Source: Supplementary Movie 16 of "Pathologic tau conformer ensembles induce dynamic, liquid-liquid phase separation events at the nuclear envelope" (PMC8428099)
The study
The authors seed tau reporter cells with brain material from transgenic mice carrying mutant human tau (P301L), follow the tau assemblies, and test whether they affect the cell, including transport between nucleus and cytoplasm.

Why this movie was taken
It is the control of a fluorescence recovery after photobleaching (FRAP) experiment. The cells are an HEK293-derived line stably expressing the four-repeat domain of mutant human tau fused to YFP, not seeded. They were transiently transfected with a reporter encoding RFP with a nuclear localization signal and GFP with a nuclear export signal. Only RFP is used for this analysis, shown in magenta; GFP and tau-YFP overlap in emission and are not measured. Five reference images were taken, then RFP was repeatedly bleached across the entire field, so later nuclear signal should come from newly made RFP. One confocal frame every 10 min for 6 h 30 min; printed clock is h:min. Scale bar 10 µm. A companion movie films a line carrying tau inclusions.

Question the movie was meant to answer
After bleaching, does nuclear RFP signal change over the following hours in control cells, and if so how fast and how far?

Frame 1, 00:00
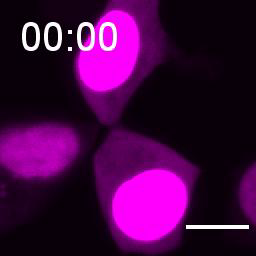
These HEK293-derived cells are holding RFP in their nuclei by active import. Ribosomes make the NLS-tagged RFP in the cytoplasm. In general, importins bind such a signal and carry the cargo through nuclear pores, and RanGTP releases it inside. RFP is probably small enough to leak back slowly if it stays monomeric, so nuclear enrichment reflects a balance between import and leak.

That balance now strongly favours the nucleus. In the two strongest expressers, RFP fills smooth oval nuclei roughly 10 to 13 µm long, while a faint, even cytoplasmic pool outlines each cell body; this pool is probably protein in transit or leaked back. Both nuclei are saturated, so their true nuclear-to-cytoplasmic ratio is higher than it looks and nucleoli would be hidden. Two neighbours have dimmer nuclei, as expected when transient transfection delivers different plasmid doses, although focus may contribute. Tau-YFP is not displayed, so this frame cannot show its state; the cells were not seeded.

This is a pre-bleach reference. Bleaching the whole field should destroy the cytoplasmic RFP as well, leaving no bright reserve to import. Any return would therefore depend on synthesis, chromophore maturation and import together, so its speed will not measure pore transport alone.

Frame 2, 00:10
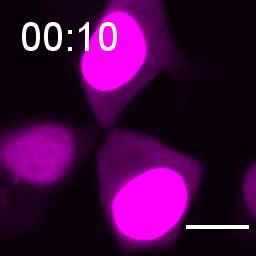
The cells are still holding RFP in the nucleus, and ten minutes of undisturbed import and leak has not visibly shifted the balance. Both strong expressers keep saturated nuclei with sharp edges against a faint cytoplasm, so their nuclear envelopes remain intact as permeability barriers. Saturation would hide moderate gains or losses in these two nuclei. The dimmer neighbour is more informative: its unsaturated nucleus holds roughly the same signal, perhaps slightly less. The upper cell's cytoplasm also looks a little fainter, but a small change in focus or cell thickness, or mild bleaching by imaging, could explain both.

The cells are moving while transport stays steady. The upper cell's margin and nucleus shift together, the lower nucleus becomes more obliquely elongated, and the dimmer nucleus looks shorter and rounder. Actomyosin and microtubule forces acting on the nucleus probably cause this, although a changed optical section could contribute. This is still the pre-bleach baseline, so it says nothing yet about recovery.

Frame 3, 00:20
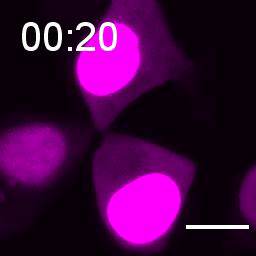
The cells keep RFP concentrated in the nucleus, but their signal is slipping slightly. Over these ten minutes the two dimmer, unsaturated nuclei lose about 6 to 8% and the cytoplasm of both strong expressers about 3%. A loss in both compartments points to mild bleaching by imaging, or a small change in focus, rather than export, which should have brightened the cytoplasm. The two saturated nuclei cannot reveal such modest changes.

The upper cell is reshaping. Its margin facing the gap spreads outward by roughly 2 µm and changes from nearly straight to concave, while the tip toward the lower cell stays in place relative to that neighbour. Probably actin-driven spreading extends the edge, and contractile cortex pulls it into an arc between adhesions. Its nucleus also looks shorter and rounder, from rotation, altered force or a different optical section.

All four nuclei shift the same way by about 1 µm, which suggests stage drift, so drift may also account for some of the movement I earlier attributed to the cells.

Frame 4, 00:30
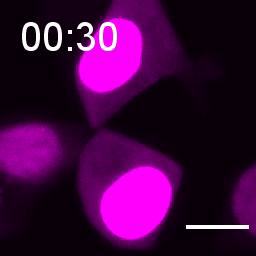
The cells still hold RFP in the nucleus in this fourth reference frame. One dimmer nucleus brightens by about 4% while the other dims by about as much, and the cytoplasm of both strong expressers barely changes. Opposite changes this small are probably focus or movement, so import and leak still appear nearly balanced over these ten minutes, within the limit set by saturation.

The lower cell is moving its cytoplasm around its nucleus. Its margin facing the dimmer neighbour and its opposite corner both shift about 2 µm toward that neighbour, while its nucleus moves only about 1 µm, leaving less cytoplasm on the trailing side. Probably actin-driven protrusion and rear contraction move the body, with the nucleus lagging. The upper cell's margin stays concave. The very faint process at its outer corner, present since the first frame, now reaches about 3 µm farther outward while its side branch toward the gap shortens, so this is probably an existing thin protrusion being remodelled. The upper nucleus moves differently from the other three, whose similar displacements suggest continuing drift, so its movement within the cell is probably real.

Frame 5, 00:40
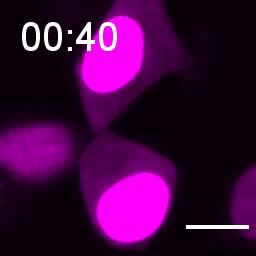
The cells still hold RFP in the nucleus in this last of the five reference images, close to balance but with a slow loss. Across the reference series both unsaturated nuclei have dimmed by about 13 to 14% and the cytoplasm of the strong expressers by about 7 to 8%. A decline in both compartments fits mild imaging bleaching, perhaps 2 to 4% per frame, better than RFP export, although focus may add to it. In this interval the nucleus beside the lower cell also extends about 1.5 µm toward that cell and its edge softens, so a flatter nucleus or shifted section contributes there. The strong expressers' nuclei remain saturated and sharply bounded.

The nuclei no longer share one displacement, so drift alone cannot explain these movements. The lower cell narrows by about 1 µm as its outer corner pulls in, and its nucleus shifts away from the upper cell. Probably cortical actomyosin contracts and pushes the nucleus. The upper cell's tip stays against its neighbour and broadens slightly. Its faint outer process swings away from the gap and shortens by about 1.5 µm but does not disappear; it has persisted through all five frames, so it is a lasting, mobile protrusion.

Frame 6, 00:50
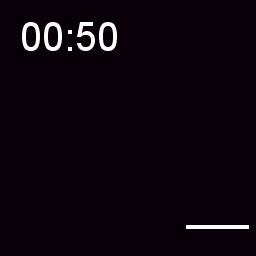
The cells have lost their fluorescent RFP because the laser has bleached it, not because they exported or degraded it. All four nuclei and the faint cytoplasm go dark within one interval, down to background. Export or envelope rupture would have brightened the cytoplasm, and degradation would be unlikely to clear saturated nuclei in ten minutes. The RFP molecules are probably still there with destroyed chromophores, and import and leak presumably continue unseen. The frame is completely uniform, so nothing in it proves that it is more than a blank. However, the companion movie still shows faint cells at this same time, so a real post-bleach image with signal below the display threshold is likelier.

With no visible reserve in either compartment, new signal must come from newly fluorescent RFP. I should refine my first note: RFP made before bleaching but not yet matured may survive, and any already in the nucleus could brighten without further synthesis or import. Cell shape and health, including possible light damage, cannot be judged here.

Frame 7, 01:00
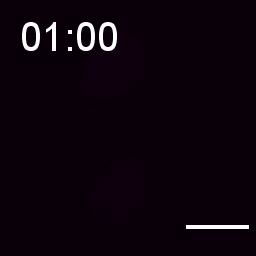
The two strong expressers are probably starting to regain fluorescent RFP in their nuclei. A patch barely above background, roughly 9 to 10 µm across, appears in each of these cells at about the place and size of the nucleus. The dimmer neighbours and all cytoplasm remain dark, which fits more RFP production in the strong expressers, although weaker signals would fall below the display threshold.

This first trace need not be new synthesis or import. RFP made before bleaching, some of it already in the nucleus, could be completing its chromophore, and some bleached molecules may be returning from reversible dark states. Incomplete bleaching is also possible, especially if the previous frame was a blank. Compression makes the patches blocky, so their edges say nothing about nuclear shape or envelope integrity. If the signal keeps climbing over the next frames, ongoing production and nuclear accumulation become more likely than a fixed residue.

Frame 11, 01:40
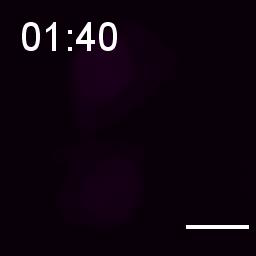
The two strong expressers are making RFP fluorescent again and concentrating it in their nuclei. The signal climbs gradually over these 40 minutes, which weakens my earlier alternatives of a fixed bleaching residue or a quick return from dark states. Fluorescent RFP becomes detectable in the cytoplasm too, first in the upper cell, and each nucleus then stands out from its surroundings. Probably ribosomes keep supplying NLS-RFP and importins still carry it inward, although RFP that was already in the nucleus may also be maturing there. Accumulation is slow: both nuclei remain far below their pre-bleach brightness, as expected if synthesis and chromophore maturation limit the return.

The upper cell recovers slightly ahead of the lower one, probably because it produces more RFP, while the dimmer neighbours stay below detection. The upper cell also keeps its tapered extension toward the lower cell, and neither cell has obviously rounded up or collapsed, so severe light damage looks unlikely.

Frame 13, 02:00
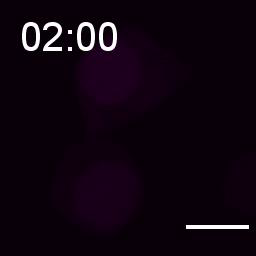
The cells keep rebuilding their nuclear pool of fluorescent RFP. Over these 20 minutes both strong expressers' nuclei brighten by roughly a third and stand out as round bodies about 10 to 11 µm across. The upper cell's cytoplasm brightens in about the same proportion and stays at a bit over a third of the nuclear level. Import therefore probably keeps pace with supply and holds a steady gradient, but it does not empty the cytoplasm. The nuclear envelopes probably still act as barriers. Some of the gain may still be RFP made before bleaching: in budding yeast, red fluorescent proteins take about 31 to 129 minutes to half-mature, mCherry about 52 [PMC8938947]. At a little over an hour after the bleach, fresh synthesis and late maturation therefore cannot be told apart, and the RFP variant is not named.

A third cell, beside the lower one at the edge of the field, also becomes detectable. More of it comes into view while its brightness hardly changes, so movement explains much of its growing patch. It is probably one of the dimmer neighbours recovering later because it makes less RFP.

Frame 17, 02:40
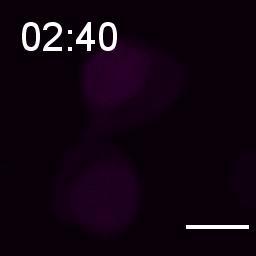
The cells keep adding fluorescent RFP to their nuclei, with no plateau 100 minutes after the bleach. The upper nucleus brightens in small steps throughout these 40 minutes, while the lower one gains less, so the gap between them widens. This is expected if each cell's reporter dose and synthesis rate set its recovery, although import capacity or focus could differ too. Both nuclei remain far below their pre-bleach level.

The upper cell's cytoplasm also becomes slightly easier to see but stays well below its nucleus. RFP leaking back out as the nuclear pool grows, on top of new protein awaiting import, probably explains this; out-of-focus nuclear light may add to it.

The third cell stops gaining, and less of it remains in view, so movement or focus may have contributed to its earlier rise.

The upper nucleus changes from round to obliquely oval while keeping a distinct boundary, probably through cytoskeletal force or rotation, with its import barrier apparently intact.

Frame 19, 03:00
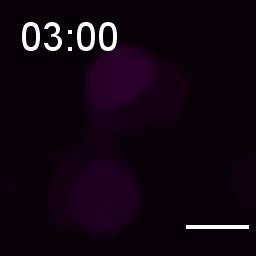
The cells continue to accumulate fluorescent RFP in their nuclei two hours after the bleach. The upper nucleus gains about 14%, spread evenly over the two intervals and at the same pace as in the preceding 40 minutes; the lower one gains about 9%, more slowly than before. Both remain far below their reference level. The nuclei stand out clearly from their faint cytoplasm, so import probably still keeps pace with the trickle of newly fluorescent RFP.

The third cell stays about as faint as before. A trace on the other side of the lower cell persists in the last two frames, possibly another weak expresser crossing the detection threshold, though it is close to background.

The upper cell is also reshaping: its outer lobe shifts about 2 µm toward the lower cell's level and becomes blunter, while its nucleus extends about 1 µm toward that lobe. Cortical actomyosin probably redistributes the cytoplasm, indicating that the cell remains mechanically active after the bleach.

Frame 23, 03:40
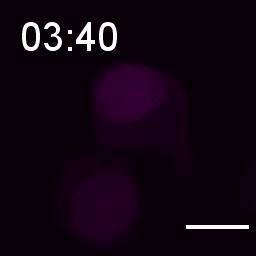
The cells keep refilling their nuclei with fluorescent RFP, unequally and now more slowly. Over these 40 minutes the upper nucleus gains about a fifth and the lower one about a tenth, with shrinking steps; neither approaches its reference brightness. The third cell also brightens although less of it is in view, so it too is recovering. The upper cell's nucleus stays about three times as bright as its cytoplasm, so import probably still captures most new RFP, and supply remains the likelier limit. The trace beyond the lower cell is no longer clearly visible, which weakens my suggestion of another recovering expresser.

The upper cell reorganizes more clearly. Its body first rounds and its taper toward the lower cell broadens into a nearly straight margin; then, in the last 20 minutes, its outer corner extends a process about 4 to 5 µm long beside the gap. Probably actin polymerization drives this protrusion while cortical contraction reshapes the body. Its nucleus moves about 3 µm toward the lower cell, roughly twice as far as the lower nucleus, so shared drift explains only part. Such activity argues against severe light damage.

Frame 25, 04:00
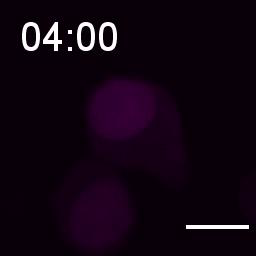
The cells add little RFP to their partly rebuilt nuclear pools over these 20 minutes. Both nuclei gain only about 3%, and the upper one's pace falls to about a third of its pace over the preceding 40 minutes. Both remain far below their reference level and distinct from faint cytoplasm, so import probably still maintains the gradient. Just over three hours after the bleach, supply of fluorescent RFP is probably approaching its losses through turnover, leak and imaging bleaching, but the interval is too short to call this a plateau.

The upper cell fills out its new process instead of lengthening it. The process base widens first, and by 04:00 it merges with the body as a broad, tapered lobe. Probably actin-driven spreading and cytoplasmic flow widen it. The lower nucleus becomes narrower and more obliquely oval, through cytoskeletal force, rotation or a changed section. Both nuclei move the same way, the upper by nearly 3 µm and the lower by about 1.5 µm, with more than half of it in the last ten minutes, so drift probably contributes substantially.

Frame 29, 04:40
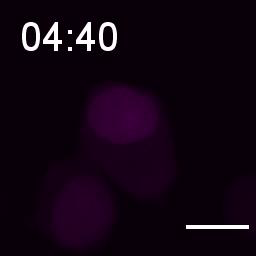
Both strong expressers are still adding a little fluorescent RFP to their nuclei. The gain is about 5 to 6% in each over these 40 minutes, no faster than in the preceding 20, so supply still slightly exceeds loss but both cells are near balance. A rounder or thicker nucleus in the optical section could contribute. Both nuclei still stand out from dim cytoplasm, so import probably continues to hold the gradient.

The upper cell withdraws its process. The process is still drawn out at 04:20, becomes ragged and blunt by 04:30, and merges into a smooth, rounded lobe by 04:40. Probably adhesions at the tip release and cortical actomyosin pulls the edge in. The lobe's cytoplasm looks slightly brighter, perhaps because it is thicker rather than richer in RFP. The nucleus turns more transversely oval and sits closer to the outer margin. The lower nucleus and the third cell shift together by 2 to 3 µm while the upper nucleus barely follows, so drift alone cannot explain the rearrangement.

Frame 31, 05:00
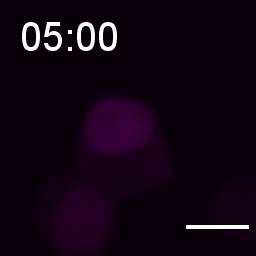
The cells keep their partly rebuilt nuclear RFP pools with no clear gain over these 20 minutes. The upper nucleus stays brighter than the lower one, both remain far below reference, and their steady contrast with the cytoplasm suggests that import still holds the gradient. A slow rise in the upper nucleus could continue below what this display resolves. More of the third cell comes into view, so its larger patch is no evidence of faster recovery.

The upper cell keeps pulling in its lobe. The rounded end first squares off, then becomes an oblique margin with one pointed outer corner, while the cytoplasm beyond the nucleus shortens by roughly 2 to 3 µm and fills the gap beside the lower cell. Probably cortical actomyosin retracts the edge while a remaining adhesion holds the corner. Both nuclei shift together by about 2 µm, mostly in the last ten minutes, so drift probably explains much of their movement but not the lobe's shortening.

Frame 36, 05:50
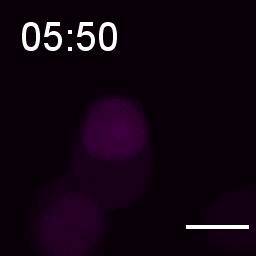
The cells hold their modest nuclear RFP pools nearly steady over these 50 minutes. Both nuclei gain at most a few percent. The upper one also changes from transversely oval to nearly round, so greater thickness in the optical section could account for its share, and the lower one lies against the edge of the field, so its reading is less secure. Almost five hours after the bleach, both remain far below reference but brighter than their cytoplasm, so import probably still holds the gradient while slow supply and losses keep net gain small.

The upper cell finishes withdrawing its outer side. The pointed corner disappears within the first ten minutes, as expected if the adhesion I suggested there let go. The body then narrows from about 15 to 13 µm and lengthens slightly alongside the lower cell, becoming a smooth oval. Probably cortical tension rounds the freed margin, and the changed load lets the nucleus round up too. The lower nucleus and third cell shift together by about 2 µm, probably mostly drift.

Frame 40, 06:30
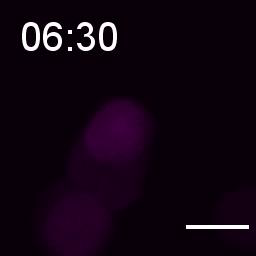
The cells end the movie holding modest nuclear RFP pools, with no resolvable gain over these last 40 minutes. Both nuclei stay brighter than their cytoplasm, so import probably still maintains the gradient. Across the 5 h 40 min since the field went dark, recovery is unequal in size but similar in course: each nucleus rises fastest early and levels off. The upper one reaches half its final level by about 02:10 and the lower one, which ends at about 60% of the upper, by about 01:55. Neither approaches its reference, and saturated reference images prevent calculating the fraction recovered. Slow supply of fluorescent RFP, offset by turnover, leak and imaging bleaching, probably limits the return more than pore transport, but this movie cannot separate them.

The upper cell remains mechanically active. A small bulge shows on its outer flank at 06:00 and 06:10, then subsides, while its nucleus goes from nearly round to obliquely oval and its body tilts to the same axis. Probably cortical tension and cytoskeletal forces turn both together. The roughly 1 µm shift shared by the nuclei is probably drift.

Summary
These HEK293-derived cells make NLS-tagged RFP in the cytoplasm and concentrate it in the nucleus, presumably by importin-driven transport through nuclear pores against slow leak. In the five reference frames (00:00–00:40) nuclei are much brighter than the faint cytoplasm, and the two strongest expressers are saturated. The unsaturated nuclei dim by about 13% and the cytoplasm by about 7%, probably through mild imaging bleaching. At 00:50 the field is dark, as expected if bleaching destroyed fluorescence in both compartments. A nuclear trace appears by 01:00, and by 01:40 fluorescent RFP is clearly returning. Both strong expressers then follow a decelerating rise: fastest in the first two to three hours, creeping after about 03:40, with no gain after 05:50. A third, weaker cell recovers later. Recovered nuclei stay roughly three times as bright as their cytoplasm, so import probably keeps working while new fluorescent RFP arrives slowly. Early return may include RFP maturing inside the nucleus. The upper cell also extends a process by 03:40, withdraws it from about 04:30, and becomes a compact oval by 05:50, so it remains mechanically active.

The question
Yes, nuclear RFP returns in these control cells, but slowly and incompletely. The two nuclei reach half their final level about 85 and 65 minutes after the bleach and gain only about 10–15% after 04:00. On this display they end at roughly 18% and 11% of the saturation level. Because the reference nuclei exceed that level, these are upper limits on the recovered fraction, if the display is linear. The unsaturated cytoplasm ends at about a fifth and an eighth of its reference.

The movie answers partly: direction and time course are visible; the exact fraction is not. Few cells are followed, and synthesis, maturation, import and loss are not separated. In the companion movie of the inclusion-bearing line, two cells recover more on their own display: nuclei reach about half to two thirds of saturation by 02:10 and cytoplasm about a third of its reference. Reporter dose and imaging settings may differ, so these two movies alone show neither a tau-induced delay nor its absence.

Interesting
1. Imaging may shape the levelling off. A loss of 2–4% per frame, as in the reference series, would limit recovery noticeably over 35 frames. Moderate confidence in the loss, low in its cause, because focus also changes. Test: image the same cells less often after bleaching, and film unbleached cells.

2. The two strong expressers recover to different levels. Synthesis, turnover or import may differ. Moderate confidence in the difference, low in its cause. A dimmer neighbour that was brighter at 00:40 than the one at the opposite field edge does not visibly return by 02:00, but drift probably carried it partly out of view. Test: unsaturated imaging of many whole cells, with cycloheximide and a photoconvertible NLS cargo to measure import separately.

3. The upper cell's process retracts, its body becomes compact and its nucleus reorients. This could be ordinary motility, as thin protrusions were already being remodelled before bleaching, or a delayed light response. High confidence in the reshaping, low in its cause. Test: film unbleached and mock-illuminated cells with an actin marker, and inhibit myosin II.

